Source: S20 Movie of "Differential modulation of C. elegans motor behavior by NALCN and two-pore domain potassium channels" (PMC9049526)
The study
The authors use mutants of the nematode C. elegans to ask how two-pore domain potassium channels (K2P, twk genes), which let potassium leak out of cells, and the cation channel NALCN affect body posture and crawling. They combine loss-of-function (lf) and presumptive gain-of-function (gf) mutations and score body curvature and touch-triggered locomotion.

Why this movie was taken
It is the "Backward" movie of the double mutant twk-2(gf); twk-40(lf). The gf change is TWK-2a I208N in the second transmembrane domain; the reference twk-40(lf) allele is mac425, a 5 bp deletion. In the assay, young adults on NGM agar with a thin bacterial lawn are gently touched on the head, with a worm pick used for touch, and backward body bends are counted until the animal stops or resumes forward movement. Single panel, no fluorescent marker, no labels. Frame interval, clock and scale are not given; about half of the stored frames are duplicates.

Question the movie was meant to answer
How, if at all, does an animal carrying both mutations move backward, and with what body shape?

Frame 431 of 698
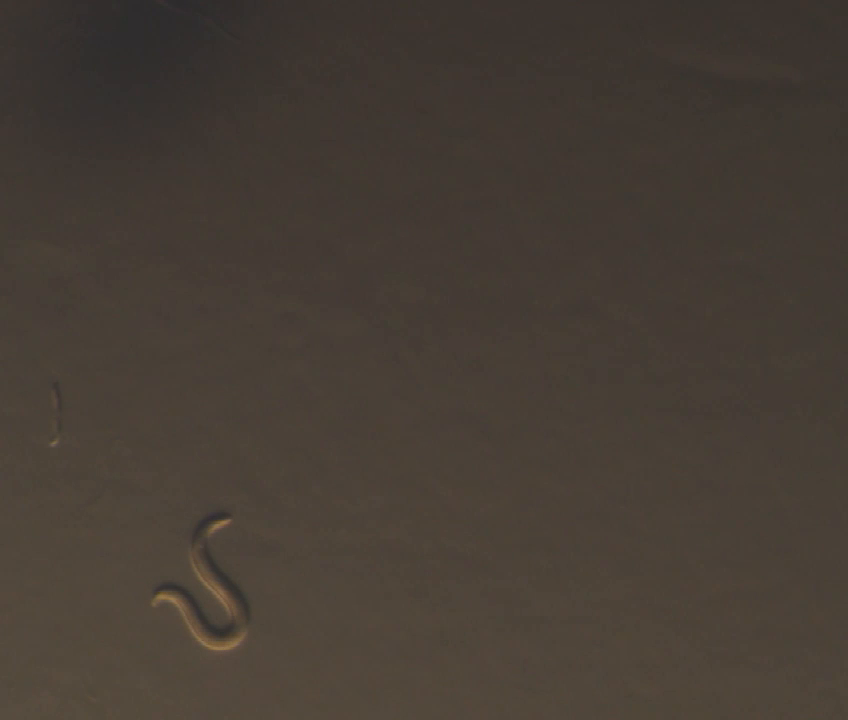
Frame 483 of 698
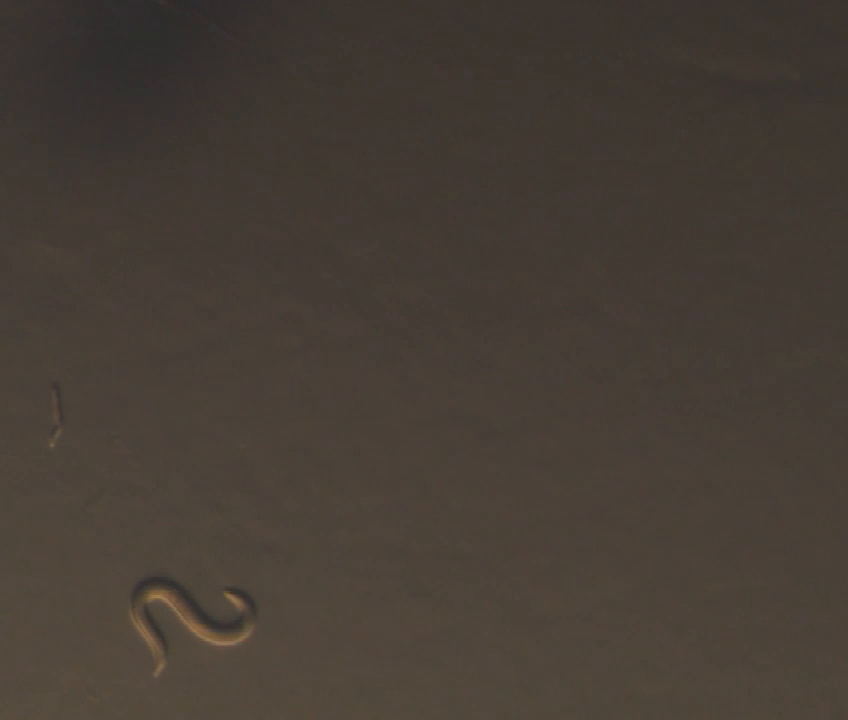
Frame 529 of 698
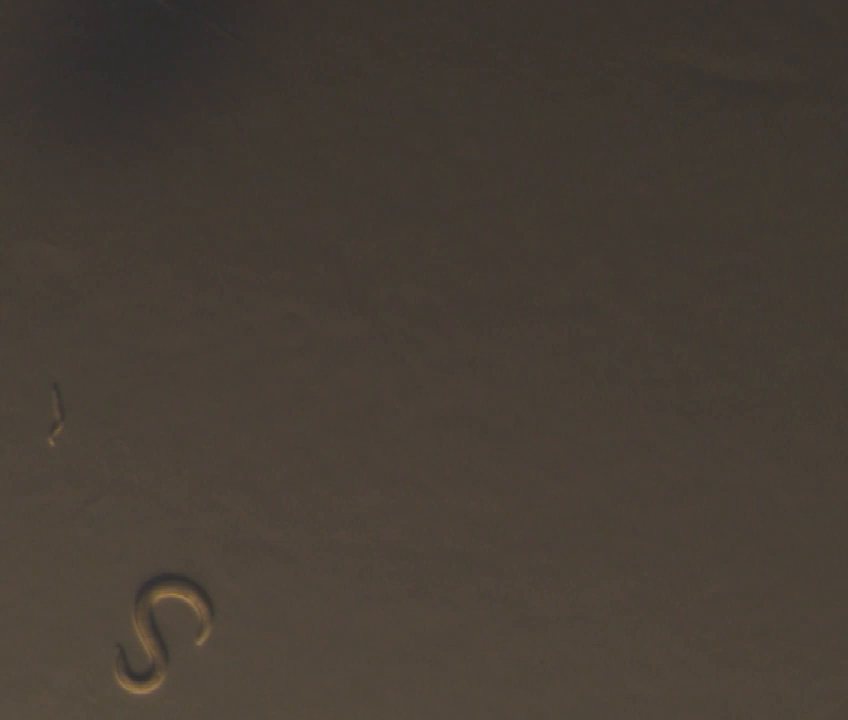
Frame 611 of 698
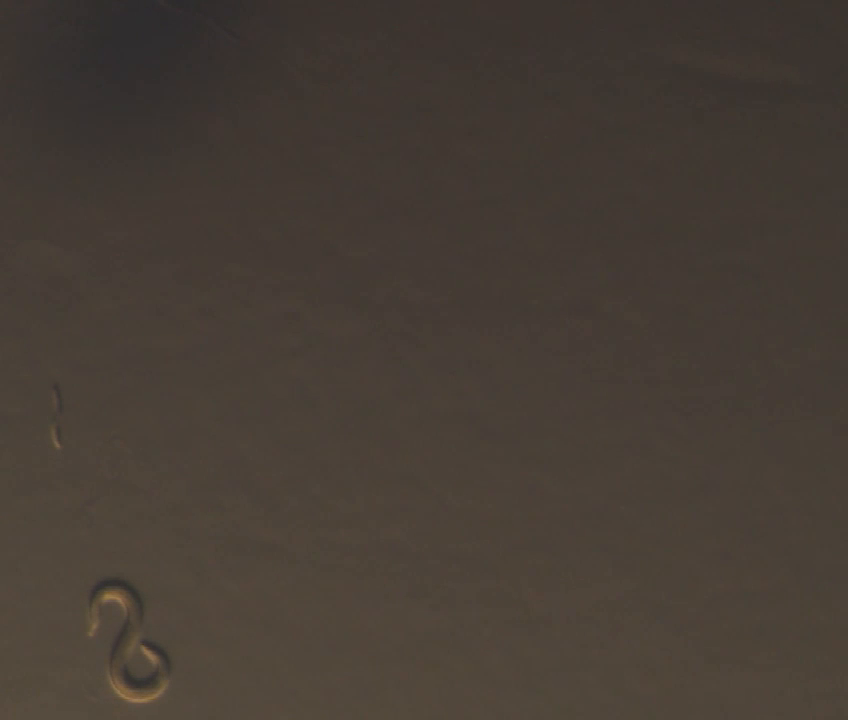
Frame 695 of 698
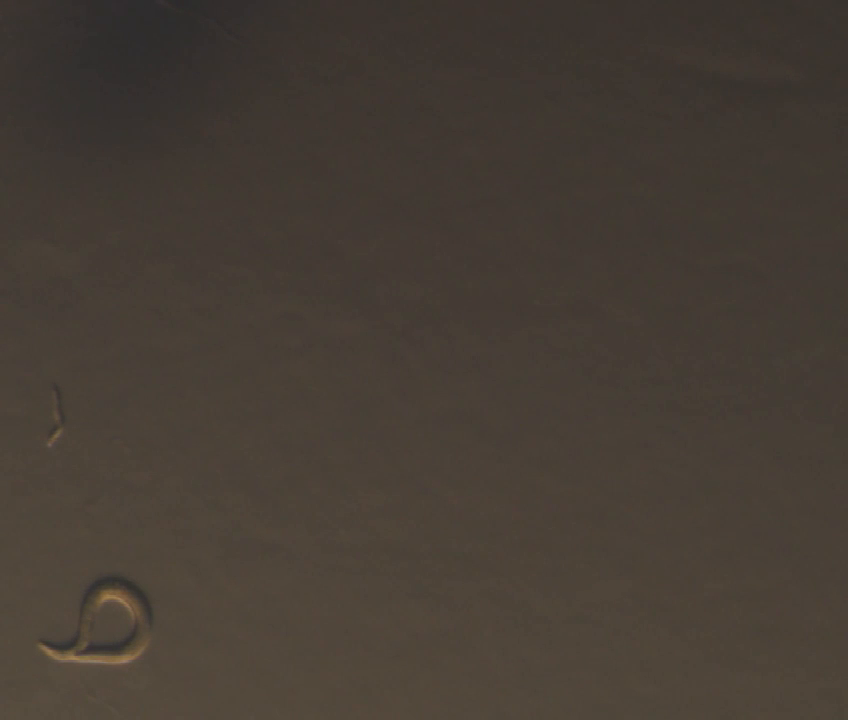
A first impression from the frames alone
The two self-contacting loops curl to opposite sides, so one of them must be dorsal. The body closes on itself twice. The first closure is a tail-led reversal bend (about frames 556-595). The second is the final head sweep (675-695), and it closes the next bend, which has the opposite sense. Bends lie in the dorsoventral plane, so one closure is ventral and the other dorsal. In other work, omega turns after reversals are strongly ventral. If the final turn is ventral, the mid-reversal loop is a dorsal over-bend, suggesting that excess bending reaches both sides. If not, the animal makes a dorsal terminal turn, which would be unusual. The notes did not compare the two senses. The opposite senses are seen; which side is ventral is not visible.

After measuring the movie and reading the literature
Mutant worm's two loops curl opposite ways
One backing mutant worm closes its body into two loops that curl to opposite sides, because they are neighbouring bends of a single body wave; in this one animal the bends on both sides had deepened bend by bend before they touched.

Limits first. The test that would name the loops, finding the ventral side, was run and was inconclusive. Everything on S20 is one animal, and its steady deepening is not reproduced in twk-40(lf) alone.

The worm backs away from a head touch and near the end closes its body twice. The first closure forms behind the tail, shut from about frame 557 to 603-611. Then the head sweeps round, meets its own flank at about 663-671 and is still there when the movie ends. Traced from head to tail, the first loop turns +222 to +264 degrees and the second -303 and -263. The first reader's observation is right.

Its meaning is more ordinary. The bend that becomes the second loop is already present while the first is shut: -143 degrees at frame 587, -196 at 603, -197 at 647, -303 at 675. It is the next half-wave of the same wave, and neighbouring half-waves alternate. No roll is seen. Since worms on agar bend dorsoventrally (established knowledge), one loop is dorsal. If the final turn follows the wild-type escape response it is ventral, and the earlier loop dorsal; that is inference from another strain.

Adjacent opposite closures occur in 2 of 5 other movies: twk-40(lf) alone (+249/+222 against -305 degrees) and, by eye, twk-48(lf) twk-40(lf). They are absent from N2, from the forward movie, and from twk-40(lf); unc-58(lf), whose closures are not neighbours.

In S20 bends deepen on both sides, from 87 to 223 and from 110 to 199 degrees, with a slight fall at the end. Hand traces of N2 are flat on one side (136-150) and rise on the other only from 115-138 to 180, as the head loop starts. twk-40(lf) is deep early and fluctuates (149-206) before its closures. So S20 starts no deeper than N2 and ends far deeper. Whether that belongs to the double mutant, to this animal, or to when filming began is untested; the N2 movie starts with no pick in view.

The paper tabulates deep backward curvature for this strain and scores curvature without sign; S10 Fig shows only single gf mutants. The nearest outside work opened describes coils as a body wave plus a head pulse. I score this as a new case of a known kind: a true observation whose opposite sense is mostly geometry, plus a weak lead on within-reversal deepening. Signed curvature in many reversals of S20's strain, twk-40(lf) and N2, filmed from the touch with a ventral marker, would settle it.

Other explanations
1) Same sense for both loops (the stated refutation): rejected by traces and by eye, below 2%.
2) Roll between loops, so both ventral: no flip seen at 603-675; about 3%, not excluded without a marker.
3) Final turn dorsal, first loop ventral: about 20%, on prior literature only.
4) A separate dorsal over-bending program: not needed, since both signs deepen; about 5%.
5) Terminal delta turn: delta turns are ventral over-turns, so the sense argument is unchanged; the movie is too short to tell.
6) Deepening is ordinary recovery after touch or one animal's variation rather than genotype: N2 stays flat on one side and rises on the other only from 115-138 to 180 as the head loop begins, which argues against a purely generic rise; but the N2 movie starts with no pick in view, so its earliest bends may be missing, and S4 shows no steady rise. Open, about 40%.

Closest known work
PMC9049526 (source, opened): same strain, deep backward curvature; no sense or time course. This is nearest.
PMC5030097 (opened, passages): coils are body wave plus a head-curvature pulse; omega and delta turns are both ventral. Same: terminal head loop on a body wave. Differs: wild type; no tail-led closure of the preceding bend in the passages read.
PMC3614513 (opened, passages): touch, reversal, ventral omega turn; 86% (n = 51) of wild-type heads touch the ventral body. Differs: other mutants; no mid-reversal loop in the passages read.
PMC5780044, PMC8966088, PMC6062986 (abstracts only): background on reversal oscillators and turn bending.
Left as new: the opposite-sense adjacent pair, and the within-reversal deepening, each in single animals.

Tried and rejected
Dorsal/ventral identification by straightening and regressing out lighting: inconclusive, early and late halves disagree in mid-body. First mask broke along the light direction; a full-frame version gave no output. Automatic tracing of N2 and twk-40(lf) failed and was replaced by hand traces. My earlier claim that progressive deepening is a twk-40(lf)-type trait is withdrawn: S4 does not show it. The need for a special dorsal program was dropped, since neighbouring half-waves alternate anyway.

